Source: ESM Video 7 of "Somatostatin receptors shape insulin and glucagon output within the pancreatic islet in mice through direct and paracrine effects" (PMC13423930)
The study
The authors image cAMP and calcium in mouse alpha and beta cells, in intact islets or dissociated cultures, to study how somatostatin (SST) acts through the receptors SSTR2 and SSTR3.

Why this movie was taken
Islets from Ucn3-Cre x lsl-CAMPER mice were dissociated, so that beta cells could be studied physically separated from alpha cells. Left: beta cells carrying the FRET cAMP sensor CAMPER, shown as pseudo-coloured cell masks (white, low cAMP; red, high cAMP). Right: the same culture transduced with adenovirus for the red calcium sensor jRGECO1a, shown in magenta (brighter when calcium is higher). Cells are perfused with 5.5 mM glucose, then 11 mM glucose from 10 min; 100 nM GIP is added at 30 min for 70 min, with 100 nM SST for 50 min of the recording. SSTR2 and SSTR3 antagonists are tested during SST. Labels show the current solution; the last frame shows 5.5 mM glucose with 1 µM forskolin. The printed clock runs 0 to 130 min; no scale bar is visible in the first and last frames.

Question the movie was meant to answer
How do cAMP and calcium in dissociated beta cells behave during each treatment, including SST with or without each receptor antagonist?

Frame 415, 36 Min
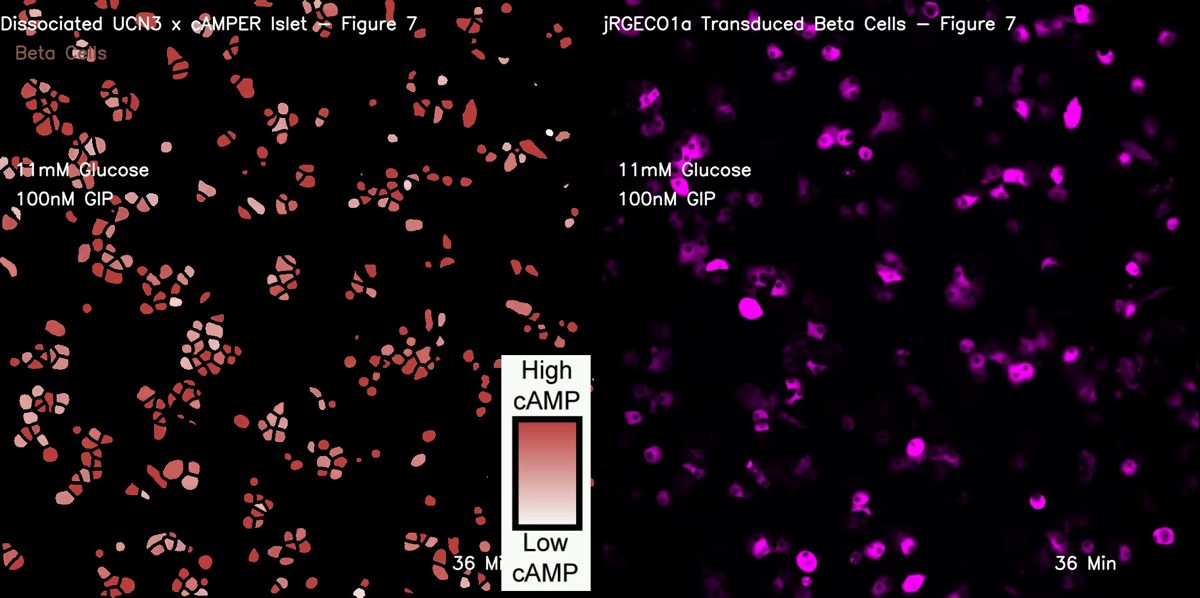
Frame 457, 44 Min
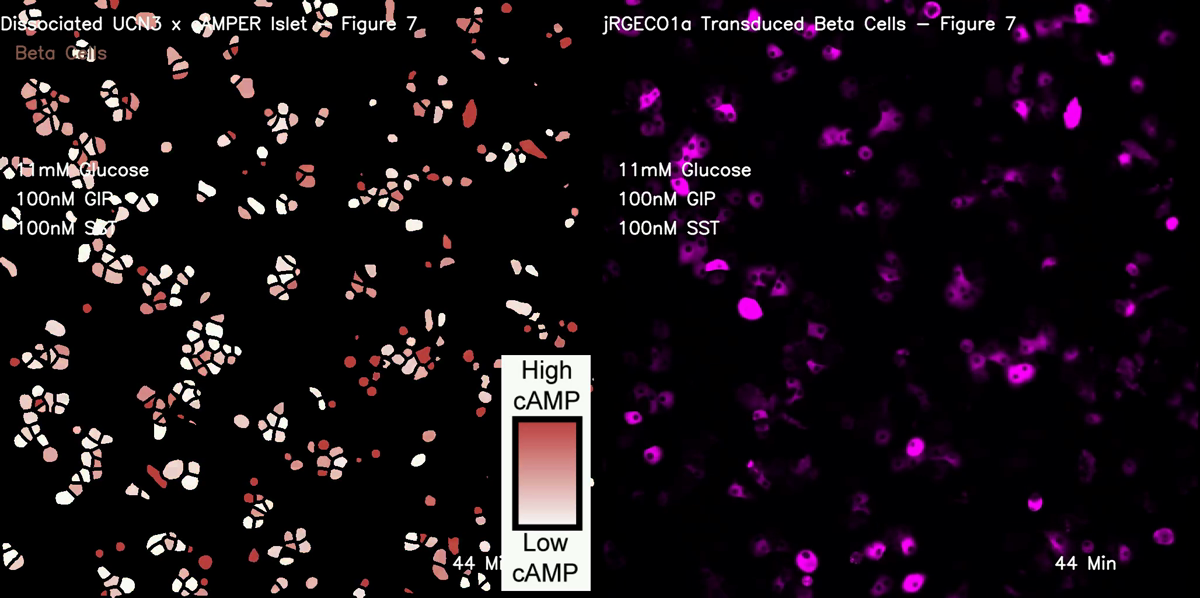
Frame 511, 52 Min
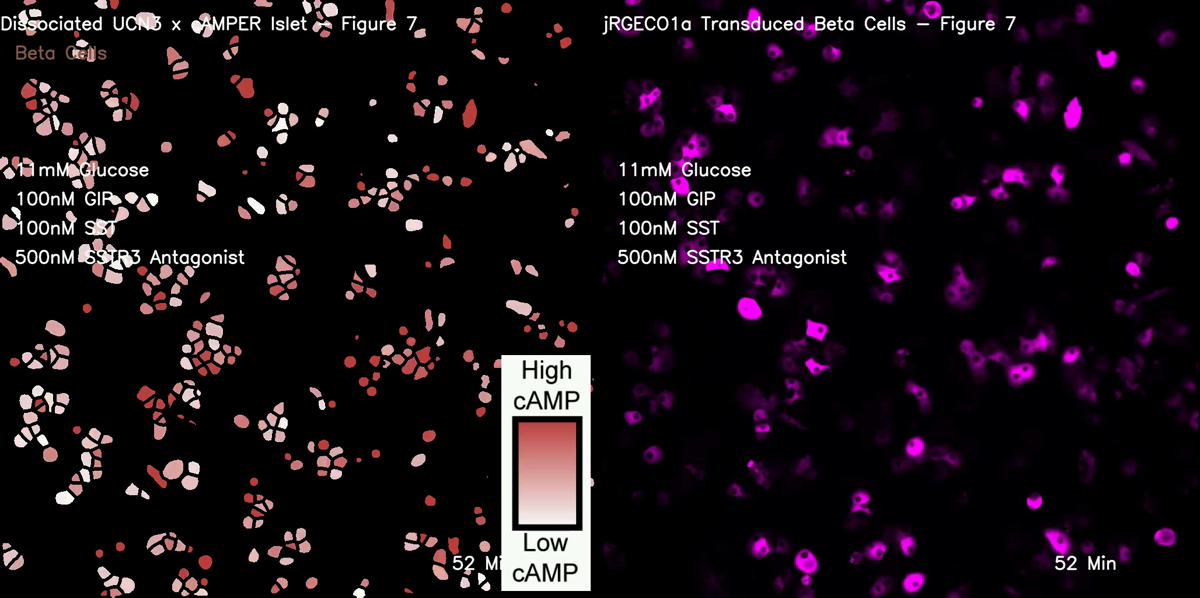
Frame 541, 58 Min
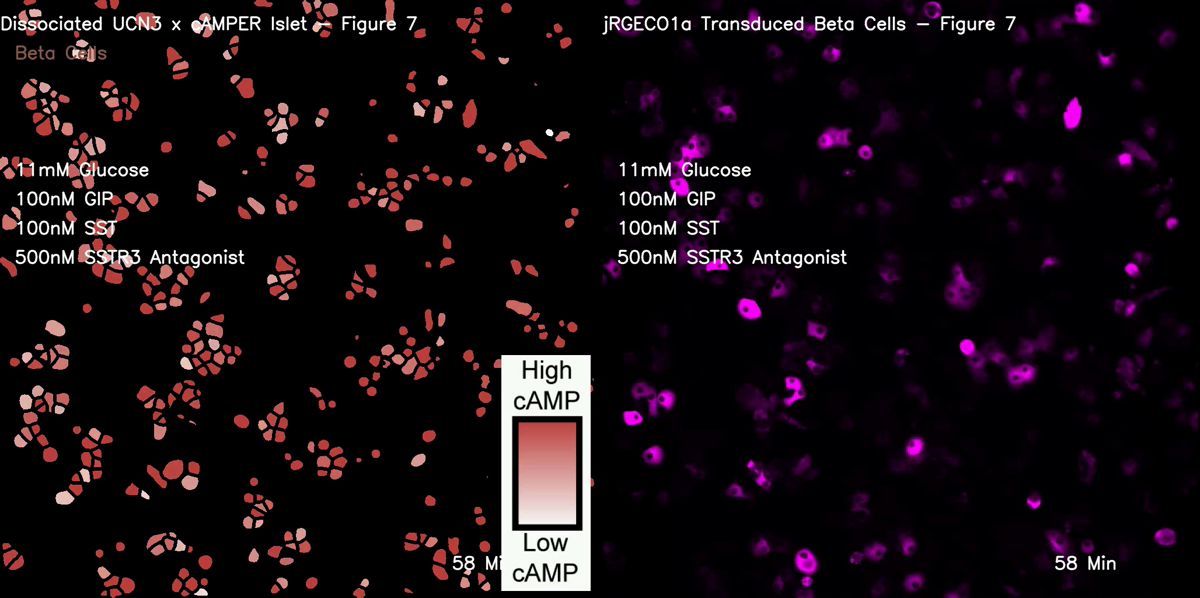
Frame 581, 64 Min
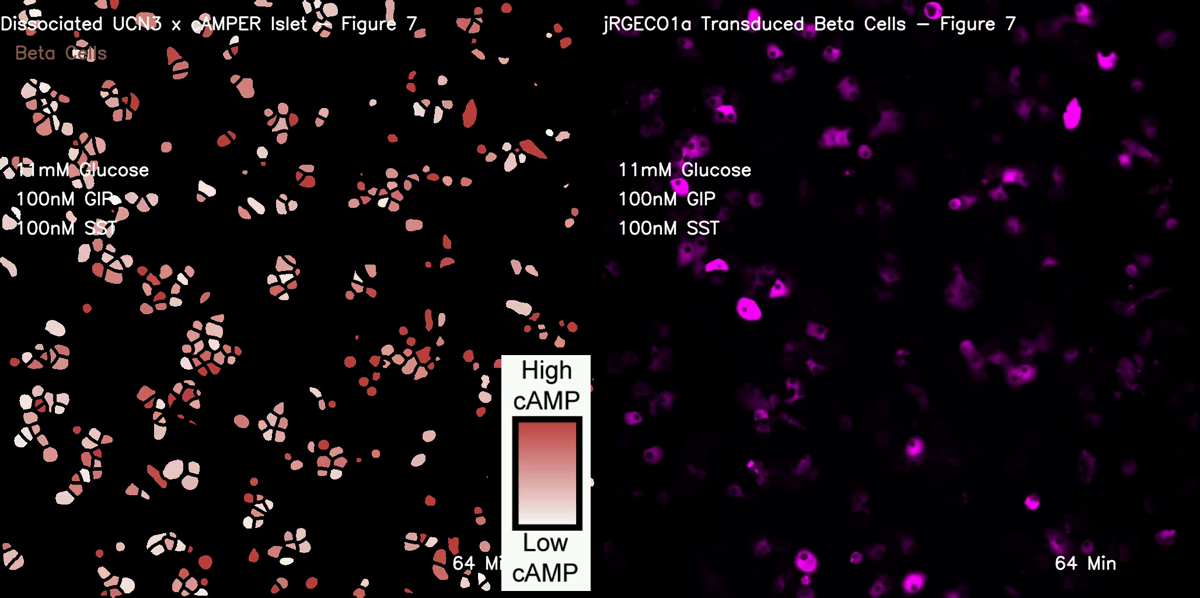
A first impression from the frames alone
SSTR3 blockade alone restores the whole GIP cAMP signal in dissociated beta cells. Seen: cAMP is low to intermediate under SST (44-51 min), starts up at about 52 min and is high in nearly every cluster by 54-56 min, at or above the first GIP level. SSTR2 blockade later gives no such rise. Established: SSTR3 in mouse beta cells is described as mainly ciliary. Inference: a receptor expected mostly on the cilium controls cAMP across the whole cell body, so either ciliary Gi signalling reaches the cytosol or a functional SSTR3 pool lies elsewhere. Dispersal and perfusion favour a direct beta-cell action.

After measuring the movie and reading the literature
SSTR3 blocker briefly restores cAMP in beta cells
In one dispersed mouse culture, blocking somatostatin receptor 3 briefly brought the hormone-driven cAMP signal of most beta cells back to its starting level although somatostatin was still present; the paper already reports this, but the fixed drug order makes the failure of the receptor 2 blocker weaker evidence than it looks.

Not tested in any movie: the SSTR3 antagonist with GIP but without SST, SSTR3- or cilia-deficient cells, or reversed drug order in dispersed cells. Cause is therefore inferred.

Somatostatin (SST) holds down the cAMP that GIP raises in beta cells. The first reader saw an SSTR3 blocker lift this brake in dispersed cells. That is real in this one culture. Redness rose in 264 of 290 masks, from a median of 0.22 to 0.65 (GIP alone, 0.59); of 233 masks SST had lowered, 219 regained at least 80%. Many masks saturate the colour scale, but 127 that do not give the same answer and overshoot GIP. The rise starts at the label change, is nearly synchronous, and is the same in closely spaced and separated masks.

It is not a lasting full restoration. Before the antagonist leaves, 146 of 233 are still at 80% and 96 at 100%; calcium is above its SST level in 219 of 290 at the peak but only 93 later.

In an intact islet with the opposite antagonist order, 47 of 58 beta masks rise, but so do 9 of 25 alpha masks. Block of SSTR3 on beta cells is the best reading. Against perfect selectivity, the same antagonist relieves alpha-cell calcium, which the authors call unexplained.

The finding is the paper's own. The text says 'as expected'; Fig 7a and 7e plot it, overshoot included. How a ciliary receptor controls whole-cell cAMP is also raised and left for future study.

Two points remain. First, the SSTR2 null is weaker than it looks. Drive had run down: removing GIP later lowered redness by 0.085, against a first rise of 0.434, and washing SST out restored only 0.030. The SSTR2 antagonist's arrival did almost nothing (+0.013), yet its removal coincided with a fall of 0.081. Lost relief, leftover SSTR3 block ending, or a perfusion step would each fit.

Second, the nearest other paper disagrees in part. In MIN6 pseudoislets, SSTR3 knockdown abolished the acute ciliary cAMP fall but left the cytosolic fall; only an 18-hour SST effect on cytosolic cAMP needed SSTR3. Cell line, incomplete knockdown, antagonist selectivity or a cell-body SSTR3 pool could explain this. Diffuse cell-body staining in ESM Fig 2 fits a pool but equally fits background. The whole-cell sensor cannot decide.

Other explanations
1. An antagonist effect independent of SST block (inverse agonism, off-target) adds to the rise: about 20%. For: unsaturated masks overshoot GIP (0.555 v 0.463); poor SST washout recovery; alpha-cell calcium effect. Against: GIP run-down explains the poor washout; rebound after Gi inhibition also overshoots; in Fig 6d alpha cAMP is unchanged. 
2. Display scaling or saturation: under 3%. Unsaturated masks and the published FRET ratio (Fig 7a, about 0.42 to 0.88, first GIP 0.79, read by eye) agree. 
3. Perfusion switch artefact: under 3%. Other switches give smaller or opposite steps; Video 6 shows brief dips at switches. 
4. SSTR2 also contributes a little and the test hides it (fixed order, GIP run-down, leftover SSTR3 antagonist): about 25%. For: -0.081 step when the SSTR2 antagonist leaves. Against: step on only +0.013, 602-per-1000 of unsaturated masks up; only 104 of 290 masks rise in calcium; no SSTR2 on beta cells; residual SSTR3 block ending, or a switch step, could cause the fall. 
5. Paracrine relief through contaminating alpha cells: under 5%. Dispersed and perfused; alpha cAMP changes little with this antagonist, though 9 of 25 alpha masks rise.

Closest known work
Nearest is the source PMC13423930 (opened): same result, same movie; nothing is left as new in the main finding. 
PMC11914567 (EMBO J 2025, opened): 100 nM SST lowers forskolin-raised cAMP in cilium and cytosol; SSTR3 knockdown in MIN6 pseudoislets abolishes the acute ciliary fall but NOT the cytosolic fall; an 18 h SST effect on cytosolic cAMP does need SSTR3. Differs: cell line, knockdown, forskolin. What is left: full cytosolic recovery by an SSTR3 antagonist in primary cells sits awkwardly with that acute result. 
PMC10478741 (Islets 2023, opened at passages): SSTR3 antagonist MK-4256, not an SSTR2 antagonist, diminished SST suppression of insulin secretion in mouse islets; calcium response to SST needs beta-cell cilia. Same receptor conclusion; no cAMP imaging in the passages read. 
PMC10955035, PMC10226274 (reviews, abstract openings only). 
PMC12642553 (preprint of the source): could not be opened.

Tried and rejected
Saturation as the source of recovery: rejected with unsaturated masks. Noise: quiet windows far smaller. Flow-front or spatial order: none. Dependence on close neighbours: none seen. A bracketed SSTR2 effect (+0.045) was dropped because its nulls varied with nearby drug steps; steps with CIs replaced it. First script ran out of memory. Literature searches for sst3-ODN-8 and for cAMP overshoot gave no direct match.

